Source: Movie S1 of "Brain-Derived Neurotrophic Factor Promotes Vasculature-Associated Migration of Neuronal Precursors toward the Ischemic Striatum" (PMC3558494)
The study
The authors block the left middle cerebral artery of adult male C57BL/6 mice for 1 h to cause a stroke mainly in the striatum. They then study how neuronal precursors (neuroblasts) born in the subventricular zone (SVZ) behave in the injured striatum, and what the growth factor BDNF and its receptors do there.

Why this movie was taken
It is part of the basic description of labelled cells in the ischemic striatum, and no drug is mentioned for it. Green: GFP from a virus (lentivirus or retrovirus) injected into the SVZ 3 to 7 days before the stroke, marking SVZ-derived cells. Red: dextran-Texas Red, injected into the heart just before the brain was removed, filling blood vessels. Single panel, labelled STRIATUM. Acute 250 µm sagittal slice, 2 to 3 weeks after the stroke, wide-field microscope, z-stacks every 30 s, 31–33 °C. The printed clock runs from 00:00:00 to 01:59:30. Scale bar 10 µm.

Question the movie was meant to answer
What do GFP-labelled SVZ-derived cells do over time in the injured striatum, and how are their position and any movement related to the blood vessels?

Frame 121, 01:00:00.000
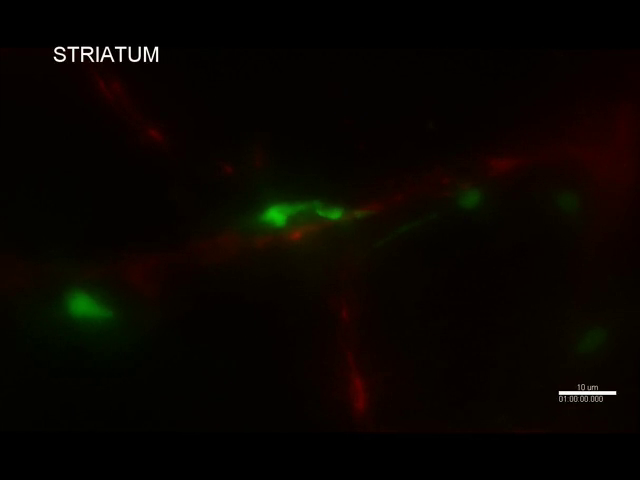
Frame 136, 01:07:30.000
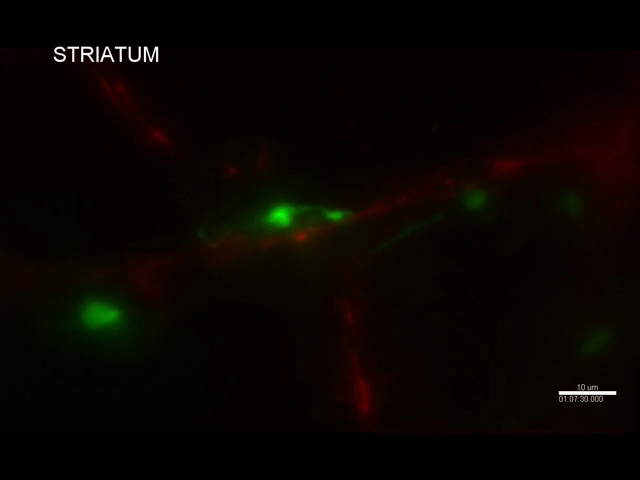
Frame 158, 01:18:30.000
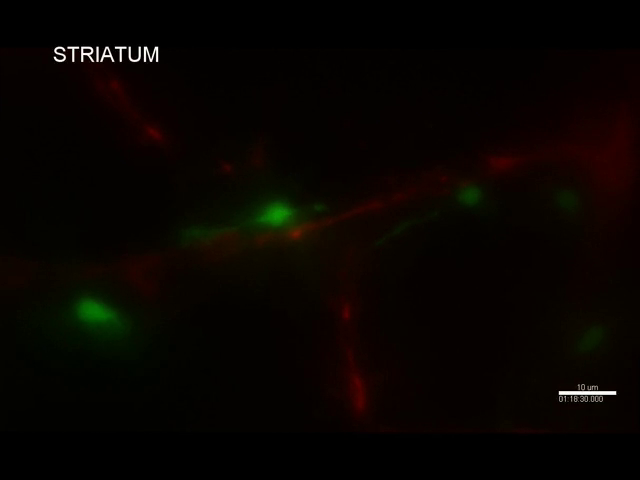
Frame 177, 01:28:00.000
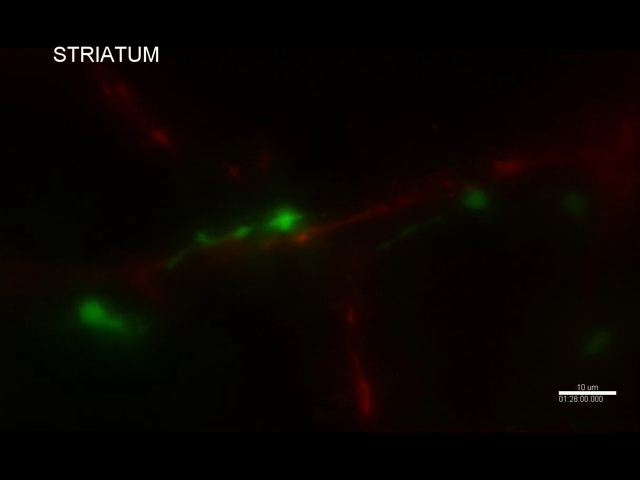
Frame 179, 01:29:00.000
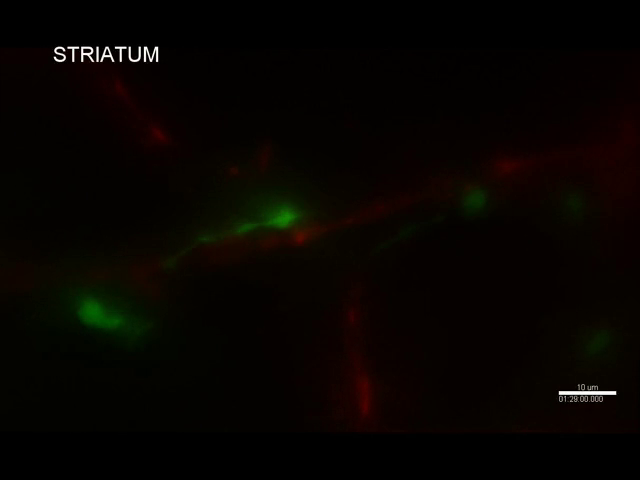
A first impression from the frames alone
The new process becomes visible at its far end first, along ground the cell had already crossed, as if a retained thread were refilled. Seen: a faint hook appears about 12–14 µm behind the soma before any link is visible. A thin bridge shows by about frame 144 and a continuous shaft by frame 164. The hook lies close to, and slightly beyond, the region where the trailing process with its end knob had stuck during the second forward step (frames 55–62). A process budding from the soma would be expected to show its base first. Inference: a sub-resolution thread or adhesive trace left by the tail may have persisted through the pause and been refilled with cytoplasm, giving the cell a physical memory of its path.

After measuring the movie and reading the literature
New process, probably outgrowth, not a refilled thread
In one paused young neuron beside a blood vessel, a new process showed first as a faint loop away from the cell body; the loop is most likely a growth cone on a dim stalk, and no thread left by the earlier tail could be detected just before it appeared.

A GFP-labelled neuroblast moves right along a vessel, pauses, then puts out a process on its former rear side and later follows it back. The first reader saw the far end of that process first and proposed that a thread left by the tail was refilled. This is one event in one cell. The decisive tests, a fine membrane-labelled stack or cutting the region, cannot be run on this file.

The loop is real. It stands out at frames 134-135, centred about 12 µm behind the soma centre, and a continuous shaft shows at normal gain only at frame 144. Drift, splices and gross focus change do not account for it.

The order is less clear than reported. A mark near the soma in frames 127-129 exceeds all 21 null frames, and near-soma signal does so again in frames 134-136, when an arc joins loop and soma glare. At equal absolute threshold nearly the whole path lights at frames 133-134. Between frames 133 and 134 the outer edge moves outward by about 2.7 µm.

Several results go the other way. Near-soma signal is within the null range in frames 130-132, so no continuous stalk was seen. With noise-scaled thresholds the cone comes first, and the neck lags in relative terms until a one-frame rise at 144. A thin neck in the glare of a saturated soma, thickening later, fits these facts; z-spacing of 3-7 µm may add to them. Similar looks occur on the same cell's leading tip (frames 1-7), in one other cell (frames 72-103) and in a later cone (frames 182-192).

The thread idea has one real support: a spot stayed behind for about 19 min after the tail retracted. It could not be separated from background after about frame 106. In averaged frames 108-126 a thread of 2-3 levels on the outer path would have been seen and was not, against about 40 levels in the later process. The loop also reached about 5 µm past the old knob. A weaker trace is not excluded.

The paper already describes resting cells that extend and retract processes with dynamic growth cones in different directions, with the soma following. The passages read do not mention remnants or order of appearance. Footprint memory is known for cells in culture. The other two movies cannot test the claim. Verdict: probably ordinary outgrowth (about 0.75, inferred); the refilled-thread reading is not supported.

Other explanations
1. Refilled thread, about 0.07. FOR: the remnant lasted about 19 min, the loop abuts its site, and the order is cone-first by z-score. AGAINST: not separable after about frame 106; averaged frames 108-126 show on-line ridge 0.1 or less on the outer path, where an injected 2-level thread would read 0.96 and a 3-level one 1.47, against about 40 levels later. The rim is 5 µm past the old knob, and the loop is 4-5 µm wide, not a lit line. A thread below about 2 levels, and a somewhat brighter one hidden near the soma, are not excluded.
2. Process tilting or moving into focus, as a main cause about 0.1, and quite possibly a contributor. FOR: 3-7 µm z-spacing; the whole-shaft jump in one frame at 144. AGAINST: other structures stay equally sharp, which cannot exclude local movement in z; background-subtracted cone flux rises 3.6-fold from frame 134 to 144 (4204 to 15164), more than simple refocusing should give, although the projection is unknown.
3. Regrowth steered by a deposit without a thread, about 0.05: not testable here; the vessel is a sufficient guide.
4. Another cell's process, about 0.03: the shaft joins this soma, which later moves along it.
5. Noise or compression: excluded from frame 134 (rim z>15); single marks in frames 130-132 may be noise.

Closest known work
Nearest: PMC3558494 (source; passages and figures opened). Same: new processes with dynamic growth cones in different directions, soma follows. Left over: the order of appearance in this one event and the 19 min remnant. 
PMC8257581 (passages opened): cells on micropatterns leave long-lived footprints that favour return to visited ground; the nearest precedent for path memory, but in culture and without a refilled thread. 
PMC7838331 (review, passages opened): saltatory movement, motile leading process in pauses, trailing-process retraction; no retained thread in those passages. 
PMC2780296 (passages opened): about one third of SVZ cells move in local exploratory patterns; no process-level detail in those passages. 
PMC11473597 and PMC9786993 (openings only, not opened): retraction fibres left behind migrating cells, a possible class for the remnant. 
The searches match titles and abstracts only; none returned a paper on refilling of a retained trailing thread in neuroblasts.

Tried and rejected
Drift, duplicates, splices and gross focus change do not explain the event. The flank-subtracted kymograph gave a cone-first order by z-score; it persists by z-score in a second measure but not at equal absolute threshold. My first reading of a steady outward advance over frames 131-134 was cut back: with null frames and several thresholds only the frame 133 to 134 step holds. Likewise the faint lines I saw in frames 130-131 are not above the null range by peak; only frames 127-129 are. Synthetic lines set the limit for an unseen thread. xmin values in a check from frame 137 hit the box edge and are not used. A separate faint object at about (200,200) in frames 62-86 was ignored.

